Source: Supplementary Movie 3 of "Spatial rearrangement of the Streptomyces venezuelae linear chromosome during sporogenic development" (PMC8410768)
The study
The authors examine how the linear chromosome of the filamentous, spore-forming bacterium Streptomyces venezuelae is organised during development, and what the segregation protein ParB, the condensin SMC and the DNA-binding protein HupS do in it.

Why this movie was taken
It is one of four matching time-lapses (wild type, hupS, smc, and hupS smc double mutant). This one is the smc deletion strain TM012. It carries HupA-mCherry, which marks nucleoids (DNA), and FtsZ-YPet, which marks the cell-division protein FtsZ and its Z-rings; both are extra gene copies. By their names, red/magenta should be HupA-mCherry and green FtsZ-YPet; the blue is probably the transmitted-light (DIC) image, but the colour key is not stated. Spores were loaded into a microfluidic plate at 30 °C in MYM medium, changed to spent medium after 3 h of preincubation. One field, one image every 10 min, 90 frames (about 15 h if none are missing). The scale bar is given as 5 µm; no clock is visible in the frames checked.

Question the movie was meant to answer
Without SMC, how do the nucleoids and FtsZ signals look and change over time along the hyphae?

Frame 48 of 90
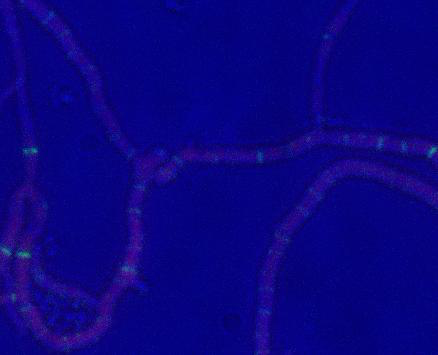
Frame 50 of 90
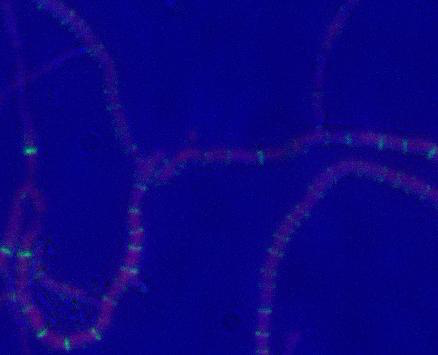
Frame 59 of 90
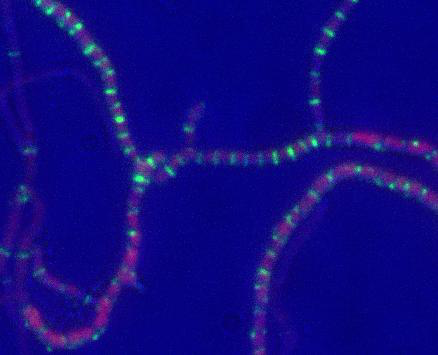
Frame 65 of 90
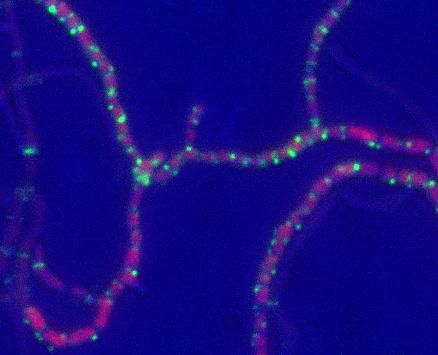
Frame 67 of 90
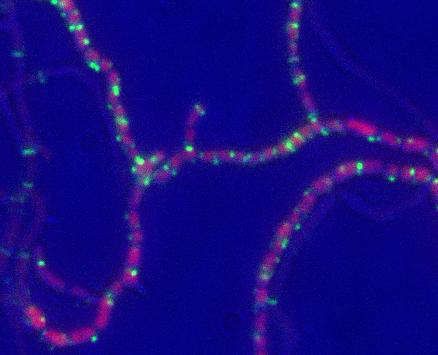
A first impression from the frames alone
Early ladders are weak, wide and short-lived; later ladders are bright, dense and persistent. Frames: beyond the slender branch the early bands are dim, about twice as far apart as those in the connecting hypha at frame 56 (by eye), and mostly gone by frame 54. The upper and connecting hyphae band several frames later, with brighter, closer rings that last until about frame 62 or beyond. Inference: the amount of FtsZ in a compartment when it commits may set ring density and lifetime, so an early, low-FtsZ compartment makes fewer and longer prespores. That could produce some of the long blocks without any failure of DNA compaction. Alternatives are compartment age, hyphal diameter or chromosome copy number.

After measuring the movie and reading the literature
Early division ladders are wider; FtsZ cause unproven
In one movie of bacteria lacking SMC, two of the three hyphal stretches that began dividing first laid down FtsZ division rings almost twice as far apart as a later neighbour, but the third did not, and the amount of FtsZ present at the start did not reliably predict the spacing.

When a Streptomyces hypha makes spores it lays down a ladder of FtsZ rings, one between each pair of future spores. The first reader noticed an early, dim, sparse and brief ladder beyond the slender branch, and proposed that low FtsZ at commitment gives fewer rings and longer spores. The decisive test, changing FtsZ level, cannot be run here, and the correlations available do not support the idea.

The spacing difference is real in this field. Of the three earliest stretches, two (A beyond the branch, and the U bend) have rings 28.7 px apart on average; none of four later stretches do, and the connecting hypha has 15.0. But the third early stretch has ordinary spacing (19.2), and single intervals of 28 px or more occur in two later stretches. Saturation is absent in the sampled early frames, and 50 of 51 later DNA gaps lie at ring positions. The exception divides a wide interval without a lasting ring.

Dimness and brevity generalise poorly. Peak FtsZ per length is lower in early ladders, yet late connecting-hypha rings are individually about as dim as A's (49 and 44). A's rings last about 10 frames, the U bend's 14, the late connecting ladder's 9. A's bars turn to haze and then side spots, which may be constriction.

Peak FtsZ correlates with spacing (rho -0.85), but fewer rings must hold less ring FtsZ per length. A seemingly predictive correlation (-0.81) used an onset that fell too late. With first-visible rings, 0 of 18 tests are significant, ranging from -0.68 to +0.41. At frame 50 early stretches contain more FtsZ than late ones. Seven partly dependent stretches cannot exclude a modest effect. Diameter and HupA do no better.

The other three movies cannot test the contrast. Intervals of 28 px or more number 0 of 15 in wild type, 1 of 24 in hupS and 1 of 5 in the double mutant.

The paper already reports wider, uneven, less stable rings and long spores in smc mutants. Rings failing to establish are known in sepH mutants, and early irregular ladders in TopA-depleted hyphae, though long-lived. Two of six wide-stretch intervals held a transient signal, but shifting signals also precede the normal upper ladder, so failed rings remain inference. What is left as new is the within-field comparison, in one movie. Many crosswall-bounded compartments, with FtsZ measured before any ring appears, would test it.

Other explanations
1) FtsZ amount at commitment sets spacing and lifetime (first reader), ~12%. FOR: peak FtsZ against spacing rho -0.85, p=0.016; pre-onset FtsZ with half-maximum onset rho -0.81, p=0.027, per cross-section -0.83, p=0.021. AGAINST: peak FtsZ per length counts rings per length (circular); half-maximum onset falls 3-4 frames late in A and D. With first visible rings, rho is -0.47 to +0.41, per cross-section -0.68 to +0.14, 0 of 18 tests significant. Mostly negative at the two stricter thresholds, so a modest effect is not excluded. U and C commit at similar FtsZ (8.8, 8.3) but space 28.7 and 16.9; A and F at 5.3 and 4.7 space 28.7 and 22.8. Lifetime: rho -0.15 with spacing. Local FtsZ does not track spacing in B or D; in C the sign is opposite (0.54-0.65, p>=0.06).
2) Onset time/age alone, ~12%. FOR: 2 of 3 early stretches wide, 0 of 4 later. AGAINST: E as early, 19.2 px; rho not significant.
3) Diameter, ~6%. A 12.5 and B 13.0 px thick, spacing 28.7 and 19.9; rho 0.44, p=0.33.
4) DNA content by pre-onset HupA, a poor proxy, ~7%. rho 0.04, p=0.94; copy number untestable here. U and E have the highest HupA but different spacing.
5) Focus, bleaching, saturation, display, ~3%. Ring and DNA-gap positions agree between channels; no saturation in the early sampled frames.

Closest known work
Nearest: PMC8410768 (source, opened): smc mutant wide spacing, uneven/less stable rings, long spores; pools hyphae.
PMC4852455 (opened): FtsZ-YPet time-lapse; ring lifetime 84±26 min wild type, 117-135 parB/parAB; timing changes at similar FtsZ level; TopA depletion gives early, irregularly spaced rings but LONG-lived (205 min), the opposite of A.
PMC7968930 (opened): sepH mutant, rings failing to establish give gaps and larger spores at comparable FtsZ; but its gaps had no discrete FtsZ signal, unlike the transient signals here.
PMC3781837 (opened): WhiA activates ftsZ; cites ftsZ overexpression restoring septation in whi mutants. No spacing test in passages read.
PMC8748795 (abstract only): SepX, crosswalls and development.
Left as new: only the within-field comparison of early and late stretches, in one smc movie.

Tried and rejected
Fixed-path kymographs for C before frame 50: the hypha moved. Half-maximum onset: late side spots pushed one A ring to 55 though visible by 44. Its significant pre-onset FtsZ correlation disappeared with first-visible onset. FtsZ at a common frame: rho -0.43 to +0.59 over 7 frames, none significant. Local HupA within B, C, D: none significant. Cross-movie FtsZ brightness not compared because display scaling is unknown. Literature searches gave no direct test of FtsZ level against ladder spacing. E and U are contiguous, so n=7 overstates independence. Not run: count of transient signals in narrow against wide intervals.

